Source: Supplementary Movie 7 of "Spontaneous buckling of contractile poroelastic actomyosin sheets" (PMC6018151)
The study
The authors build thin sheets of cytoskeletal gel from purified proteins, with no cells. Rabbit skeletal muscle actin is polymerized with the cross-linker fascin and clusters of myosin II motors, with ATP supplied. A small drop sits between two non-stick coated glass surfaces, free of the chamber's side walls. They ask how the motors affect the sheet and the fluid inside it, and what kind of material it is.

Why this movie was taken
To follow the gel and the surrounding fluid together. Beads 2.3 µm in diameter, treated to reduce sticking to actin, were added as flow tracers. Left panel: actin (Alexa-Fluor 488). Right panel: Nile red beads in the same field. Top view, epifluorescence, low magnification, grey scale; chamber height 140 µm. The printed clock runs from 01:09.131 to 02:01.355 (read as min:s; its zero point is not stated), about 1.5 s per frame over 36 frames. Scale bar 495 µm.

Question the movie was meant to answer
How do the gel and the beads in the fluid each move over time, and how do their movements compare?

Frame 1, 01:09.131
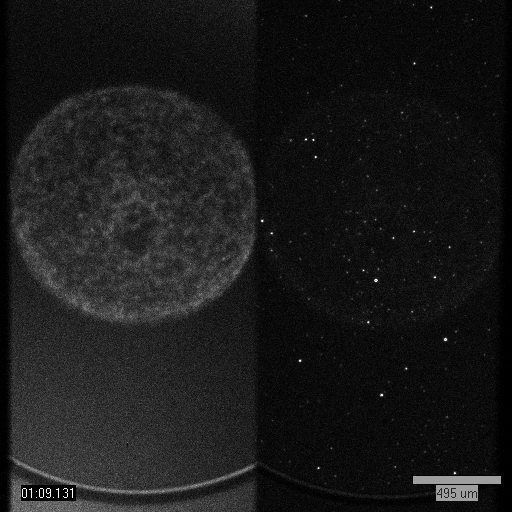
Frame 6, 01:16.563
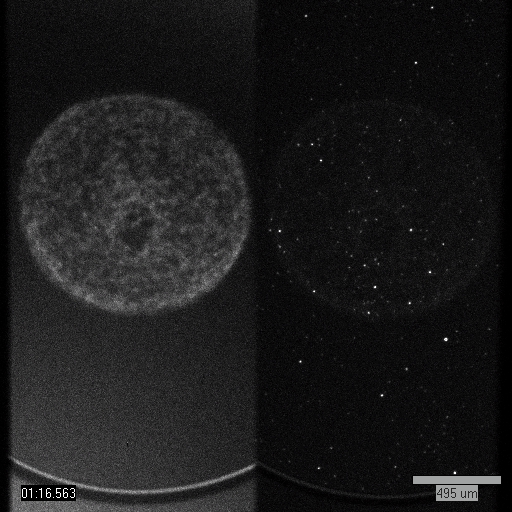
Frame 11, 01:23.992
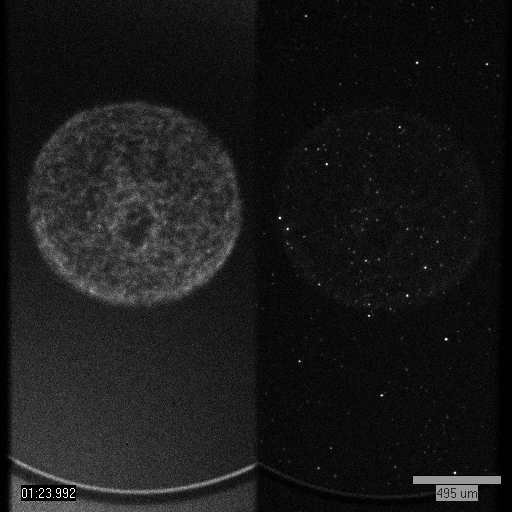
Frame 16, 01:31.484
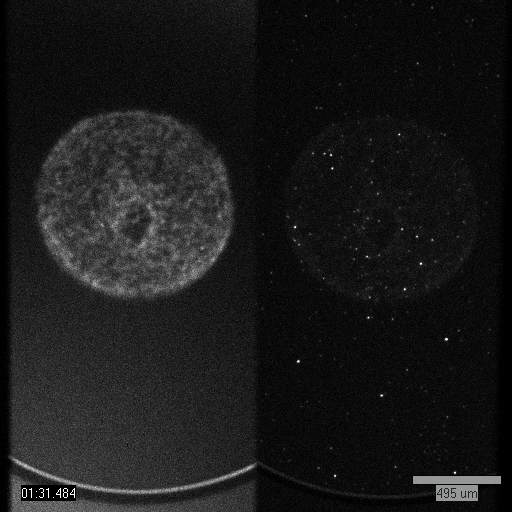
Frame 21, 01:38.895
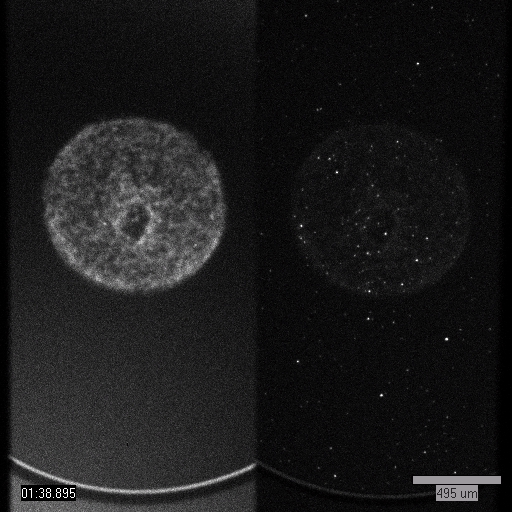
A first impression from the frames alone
Loose beads move outward much faster than draining solvent alone should require. The gel edge retreats at only 4-6 µm/s, but three loose beads run outward at tens of µm/s, and one exceeds 100 µm/s between two frames. By incompressibility, in a chamber of fixed height, the outward fluid flux need only replace the volume of the inward-moving polymer. If actin fills little of the volume, the height-averaged outflow should be well below the gel speed. The fast beads therefore suggest strong recirculation: fluid carried inward with the mesh and returned outward through thin layers above or below the sheet, or through a narrow channel. On this reading the counterflow is real but is not a direct measure of flow through the pores.

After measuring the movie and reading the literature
Few beads shoot outward; most follow the gel
As a protein gel sheet shrinks, 114 of 118 bead tracks that stay within its outline move inward with it, while seven fast beads were caught running outward, up to about 20 times faster than the gel edge; these few cannot stand for the average drainage, but whether they travel around the sheet or through wide pores is untested.

What cannot be tested comes first: this top view has no height, so flow above or below the sheet is inferred.

The observation is real. As the gel edge retreats at 7.4 falling to 3.4 µm/s, three bright beads run outward, peaking at 62, 61 and 117 µm/s, visible by eye. The value above 100 is one step of one bead. A separate search found six fast outward chains and no inward ones, against one in twelve shuffled controls. Together that is seven distinct fast beads.

The first reader missed the other side: of 118 tracks staying within the outline, 114 move inward and 3 outward, following one contraction field. Slow linking under-counts fast beads. In Movie 8, another gel, 479 of 488 spot tracks move with the gel, but beads and actin share a colour.

Is drainage enough? Replacing only the polymer needs a height-averaged outflow near 0.01-0.04 µm/s at low volume fractions (sheet thickness assumed). The paper's own Eq. 23 makes solvent speed φ/(1-φ) times gel speed, while its text reports 20 times. So these beads cannot represent the mean flow. Recirculation alone fails too: full entrainment spread evenly returns at only 1.8 µm/s. Focusing is required. A 36-176 µm² channel could carry polymer replacement at 60 µm/s, so speed does not prove an inward fluid layer.

For a bypass: beads A and C drift into the dark gap and leave by almost one lane 22 s apart (links across the gap inferred), and both stay about half as bright. Another gel in the paper collapses to about a third of the chamber before contracting sideways. Against: five of seven fast beads were not seen to use the gap, B did not dim clearly, spot width did not change clearly, and inward beads may be stuck. Outward motion fading within 150 µm of the edge fits either reading.

The paper reports the fast beads in Fig. 3 and Supp. Fig. 10, nine selected tracks; 'on average' outward does not describe the trackable beads here. I found no mention of the inward majority, the flux mismatch or flow around the sheet. Bead C's late burst is not visible in those plots. The nearest known work, PMC7173961, models cytosol dragged with a contracting network and returning where network is sparse.

Verdict: observation confirmed; 'not a direct measure of mean pore flow' supported; recirculation plausible, untested. A height-resolved tracer map would decide.

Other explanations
1. Pore drainage focused into few wide channels, no inward fluid layer (about 25%). For: pores >15 µm stated; a 36-176 µm² channel suffices. Against: fast beads at several angles (paper Fig. 3b) would have to share that small budget. Not excluded.
2. Sudden emptying of a fluid pocket under or within the sheet (about 12%). For: brief bursts. Against: lane used twice, about 22 s apart; no pocket visible.
3. Paper's reading as sole account: outflow through the mesh, accelerating with the gel velocity profile (about 5%). Against: its Eq. 23 gives solvent slower than gel at low φ, not 20 times faster.
4. Tracking or splice artefact (about 2%). Against: visible by eye, shuffle control, stable frame differences.
Compatible with any of these: inward beads stuck to mesh and not fluid tracers. For: one contraction field fits them. Against: beads treated to reduce binding. Untested.

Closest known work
Nearest: PMC7173961 (opened): model of contracting actomyosin in extract droplets; cytosol is pulled with the network and, by incompressibility, returns near the droplet boundary where network is sparse. Same principle; differs in being modelled flow around an off-centre aggregate, not tracked beads around a free sheet.
PMC6018151 (source, opened): same fast beads, read as poroelastic drainage; no inward majority or flux budget found.
PMC7759381 (opened): fluorescein carried along with moving gels in egg extract; entrainment, but no return jets, and pores about 100 nm or less.
PMC5067607, PMC4057197 (listings only, not opened).
Left as new: in this sheet, the 114 of 118 inward count, the flux budget against Eq. 23, and 2 beads using one gap-and-lane route.

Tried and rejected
Claim that inward and outward beads coexist at one spot outside the edge (proof of layered flow): first edge fit was wrong at panel-clipped angles. After repair 18 of 21 tracks at 40-70 µm are outward, and most of the inward ones lie at poorly fitted angles or lag behind the edge. Not claimed.
Spot widening as a depth signal: no clear change, which counts against the dimming cue.
Gap as the general exit: only 2 of 7 fast beads.
Drift, splices: not seen (far beads static).
First registration script failed, redone. Texture-mask gel radius unreliable in early frames; edge gradient used.
The printed 495 µm scale makes radii about 10% larger than Fig. 3c; ratios unaffected.

